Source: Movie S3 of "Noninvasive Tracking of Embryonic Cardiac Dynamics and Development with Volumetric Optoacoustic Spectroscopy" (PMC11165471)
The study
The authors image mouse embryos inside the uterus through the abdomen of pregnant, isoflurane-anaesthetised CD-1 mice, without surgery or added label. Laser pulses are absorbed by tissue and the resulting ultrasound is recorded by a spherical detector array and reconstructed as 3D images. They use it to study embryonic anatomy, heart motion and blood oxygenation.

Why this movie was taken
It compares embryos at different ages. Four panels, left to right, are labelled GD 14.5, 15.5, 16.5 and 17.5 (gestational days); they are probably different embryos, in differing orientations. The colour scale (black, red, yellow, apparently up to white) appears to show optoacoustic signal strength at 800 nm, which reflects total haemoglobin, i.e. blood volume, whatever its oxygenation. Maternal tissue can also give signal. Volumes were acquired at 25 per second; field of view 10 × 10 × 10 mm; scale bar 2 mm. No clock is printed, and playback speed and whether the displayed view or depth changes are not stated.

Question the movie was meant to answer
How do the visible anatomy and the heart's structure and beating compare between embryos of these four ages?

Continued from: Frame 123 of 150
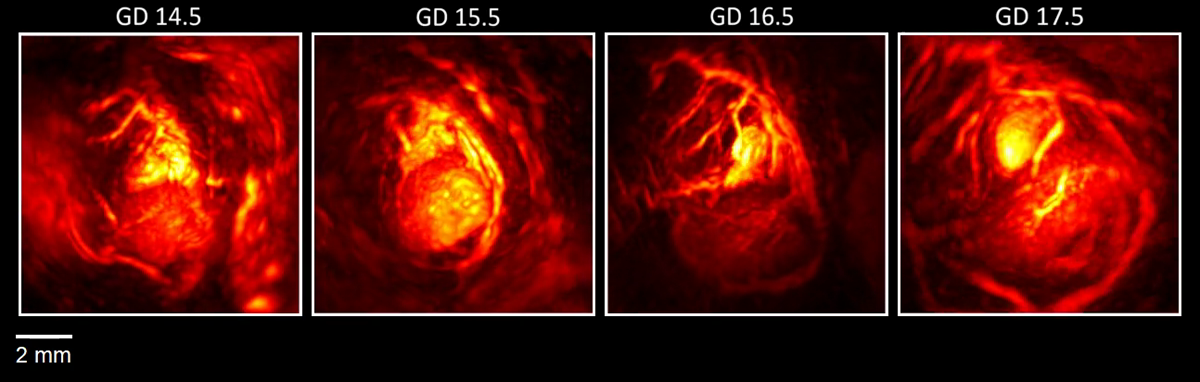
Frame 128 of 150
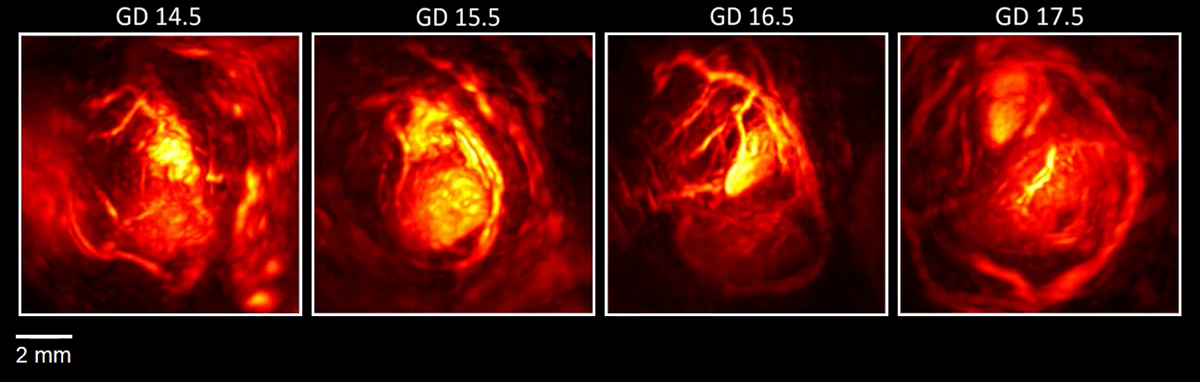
The GD 17.5 heart contracts as it returns from the swing, and it refills once its surroundings have nearly settled. The chamber beside the liver dims and shrinks while heart and liver are still displaced, so that first loss is partly movement. It then stays separate from the headward lobe before becoming one larger patch while the liver vessel hardly moves, which favours filling. The refilled chamber is dimmer than during the swing, supporting the view that movement inflated that earlier signal.

At GD 14.5, the blood pool withdraws from the liver border into a compact patch as the headward region gains signal. The branching vessels shift by little more than 0.1 mm, so this completes the fill-and-empty cycle begun last time.

The GD 16.5 heart moves blood from the rounder region into a full wedge within about three frames. Its fanning vessels swing briefly by about 0.25 mm and return, about 55 frames after the last such movement, roughly 2 s if each frame is one volume. The interval before that was similar, so regular maternal breathing would fit.

The GD 15.5 heart returns blood from the liver-border band to the headward arc, the second half of its beat, with almost no drift.

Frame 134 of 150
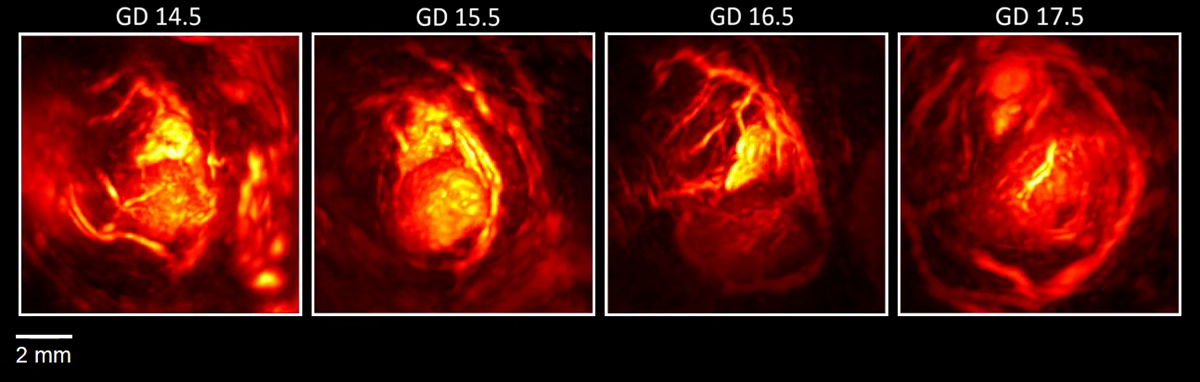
The GD 14.5 heart refills. Its blood pool stays compact for about three frames, then spreads along the liver border on the side of the branching vessels, relative to which it widens; chamber filling is the best explanation. As the pool spreads, it covers most of the fine vessel beside it, supporting my earlier view that this vessel is unmasked during emptying. In the last frames, heart, liver and branching vessels move headward together by over half a millimetre while the oblique liver vessel brightens, so movement is added to the filling. The same stage of refilling came about 15 frames earlier, roughly 0.6 s if each frame is one volume. That is about twice as long as the GD 17.5 cycle and slower than those at GD 15.5 and 16.5, though one embryo per age cannot establish an age trend.

The GD 17.5 chamber beside the liver stays full, then shrinks as the headward lobe separates, while the liver shifts only slightly, consistent with contraction. The GD 16.5 heart passes blood from wedge to rounder region as its vessels settle. The GD 15.5 headward arc stays full until the final frame or two, when it dims and the liver-border band fills.

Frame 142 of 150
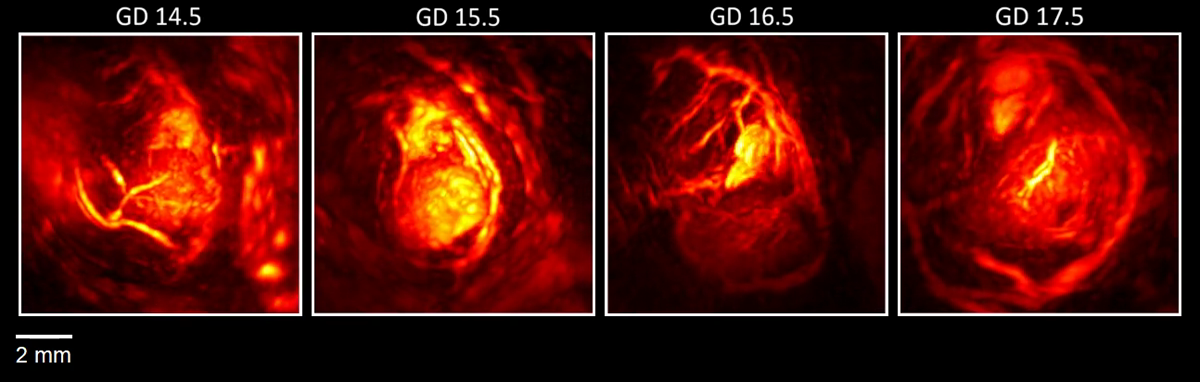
The GD 14.5 heart goes through another cycle, partly obscured by movement. Heart, liver, branching vessels and outside tissue shift headward together by about half a millimetre, and the whole pool stays dimmer afterwards, so that overall loss is probably movement. During the shift, the headward region dims most while the pool stays wide along the liver border and shows a notch between two lobes. The same form appeared at this stage of earlier beats, so atrial emptying probably contributes. Once the shift has mostly ended, the lobe along the liver border withdraws well beyond the slow drift of the branching vessels, favouring contraction.

The oblique liver vessel now joins the curved branching vessels outside the liver more clearly than the faint link visible in the first frames. Such a link would suit an umbilical or vitelline vein delivering blood to the liver, although overlap in projection remains possible.

The GD 17.5 chamber beside the liver fills into one patch, then shrinks as the headward lobe returns, while the liver vessel barely moves. The GD 16.5 heart fills its wedge, then the rounder region beneath steady vessels. The GD 15.5 heart fills its liver-border band as the headward arc dims, then returns blood to the arc; its trunk vessels move less than 0.1 mm.

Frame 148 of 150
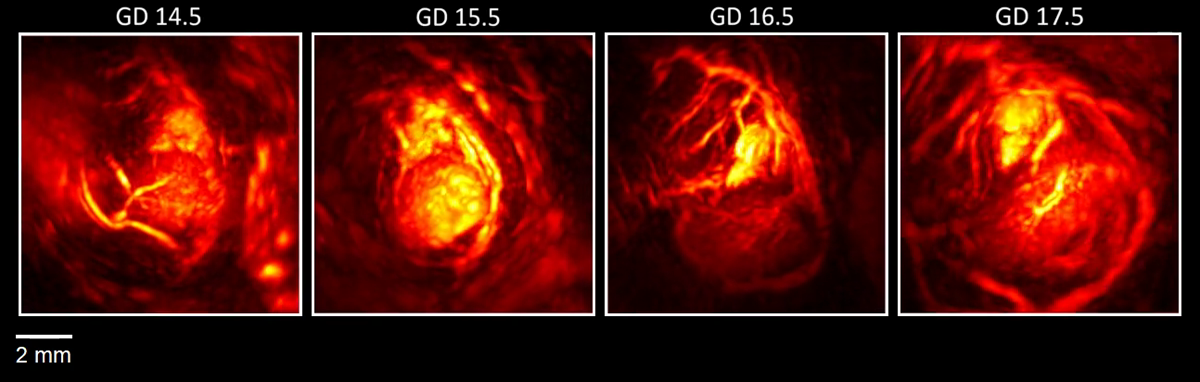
The GD 17.5 heart beats again as another whole-embryo swing begins. Its chamber beside the liver first fills as the headward lobe fades. It then narrows and the two lobes separate while heart and liver are carried more than 1 mm tailward together. The division suggests contraction, but the rising signal in both lobes need not mean more blood, because the short vessel beside the heart and streaks along its other side, perhaps chest-wall vessels, brighten with the displacement. This swing peaks about 25 frames after the last, roughly 1 s if each frame is one volume. With earlier spacings of about 22 to 34 frames, that suits somewhat irregular maternal breathing, although embryo movement remains possible.

The GD 16.5 heart fills its wedge, unmasking the vessel that reaches it, then returns blood to the rounder region beneath steady vessels. The GD 14.5 pool stays compact, then spreads modestly back along the liver border while the branching vessels drift by less than 0.2 mm, probably by refilling. At GD 15.5, the band along the liver border fills as the headward arc dims, about 11 frames after the last such filling, and blood then starts to return. The liver brightens only slightly.

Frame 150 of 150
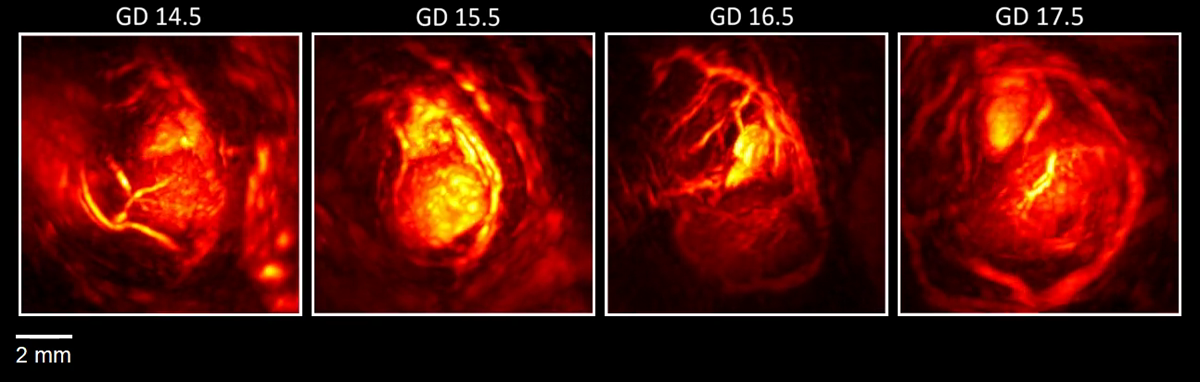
The GD 17.5 heart probably refills as the embryo returns from its swing. Its two lobes stay divided while the displacement starts to reverse, then give way to one rounded chamber. The chamber dims overall, but so do the short vessel beside it and the presumed chest-wall streaks, so that loss comes mainly from movement. A shared shift would not easily merge the lobes, although a changing imaged depth could contribute.

The GD 14.5 pool keeps spreading along the liver border beneath fixed branching vessels as its headward region dims, the same step that began earlier beats. The GD 16.5 heart changes little, its rounder region still full. At GD 15.5, blood continues to return to the headward arc.

Over the whole movie, all four hearts beat, each by an opposite change in two regions that are probably atrium and ventricle. If each frame is one volume, the average cycle is about 0.68 s at GD 14.5, 0.45 s at GD 15.5, 0.34 s at GD 16.5 and 0.29 s at GD 17.5, or about 88, 133, 176 and 207 beats per minute. The rate rises at each age, but one anaesthetised embryo per age cannot show that age is the cause.

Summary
Placental blood reaches the embryo by the umbilical vein and passes through or past the liver. The heart then pumps it, largely bypassing the airless lungs. Haemoglobin provides the contrast, so filling and emptying chambers change local signal.

If each frame is one volume, the movie lasts about 6 s. All four hearts beat throughout, each by an opposite change in two regions, probably ventricle on the liver side and atrium headward. At GD 17.5, the chamber beside the liver fills as the headward lobe disappears, about every 0.29 s. At GD 16.5, a wedge and a rounder region exchange blood every 0.34 s. At GD 15.5, a headward arc and a band along the liver border do so every 0.45 s. At GD 14.5, the pool spreads and withdraws along the liver border about every 0.68 s, and its headward region dims abruptly as the border region widens.

The GD 17.5 embryo swings more than 1 mm as a whole, peaking near frames 8, 30, 63, 89, 123 and 148, about 0.9–1.4 s apart. The GD 16.5 embryo swings about 0.3 mm near frames 18, 71 and 126, about 2.1–2.2 s apart. Both probably reflect maternal breathing, although embryo movement is possible. Shifts at GD 14.5 and early drift at GD 15.5 are less regular.

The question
The movie shows a presumed heart beside a liver, and beating, at all four ages. Rates rise from about 88 to 133, 176 and 207 beats per minute. The paper's own GD 16.5 movie with a printed clock gives almost the same rate as here, supporting one volume per frame. The direction agrees with ultrasound in isoflurane-sedated mice, where means rose from about 148 at day 14.5 to 206 at day 17.5 (PMC3951091), but fetal electrocardiography under a different anaesthetic mixture found no significant rise until day 18.5 (PMC8061630). Single embryos, anaesthesia and coarse sampling therefore limit the age trend. The GD 14.5 rate is low against the ultrasound value, perhaps because that embryo was depressed or cool.

Structure compares less well. The fanning vessels at GD 16.5, probably intercostal, and the encircling vessels at GD 17.5 depend on view and cannot be assigned to age. Two regions can be told apart at each age, but septa and left and right chambers cannot.

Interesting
The GD 14.5 headward region empties within two or three frames as the liver-border region broadens (for example frames 16–18, 69–71 and 118–120). This could be atrial contraction topping up the ventricle, which dominates filling in other mouse fetuses (PMC3951091). I am fairly confident of the exchange, less of the chambers. Phase maps from the full volumes, with Doppler ultrasound of the same embryo, could test it.

The GD 14.5 oblique liver vessel appears to join the curved vessels outside the liver, faintly in the first frames and clearly by frames 142–150. It could be umbilical blood entering toward the ductus venosus, or a vitelline-to-portal route. I am moderately confident of the connection, but overlap is possible. Tracing it in 3D and measuring oxygenation would help, since umbilical venous blood should be better oxygenated.

The GD 15.5 liver brightens by about frame 15, while the embryo slides roughly 1 mm, and mostly stays bright. Sinusoids could be holding more blood, but I think displacement into better illumination is likelier. Registering volumes, correcting for light delivery and measuring hepatic flow by Doppler would separate these.

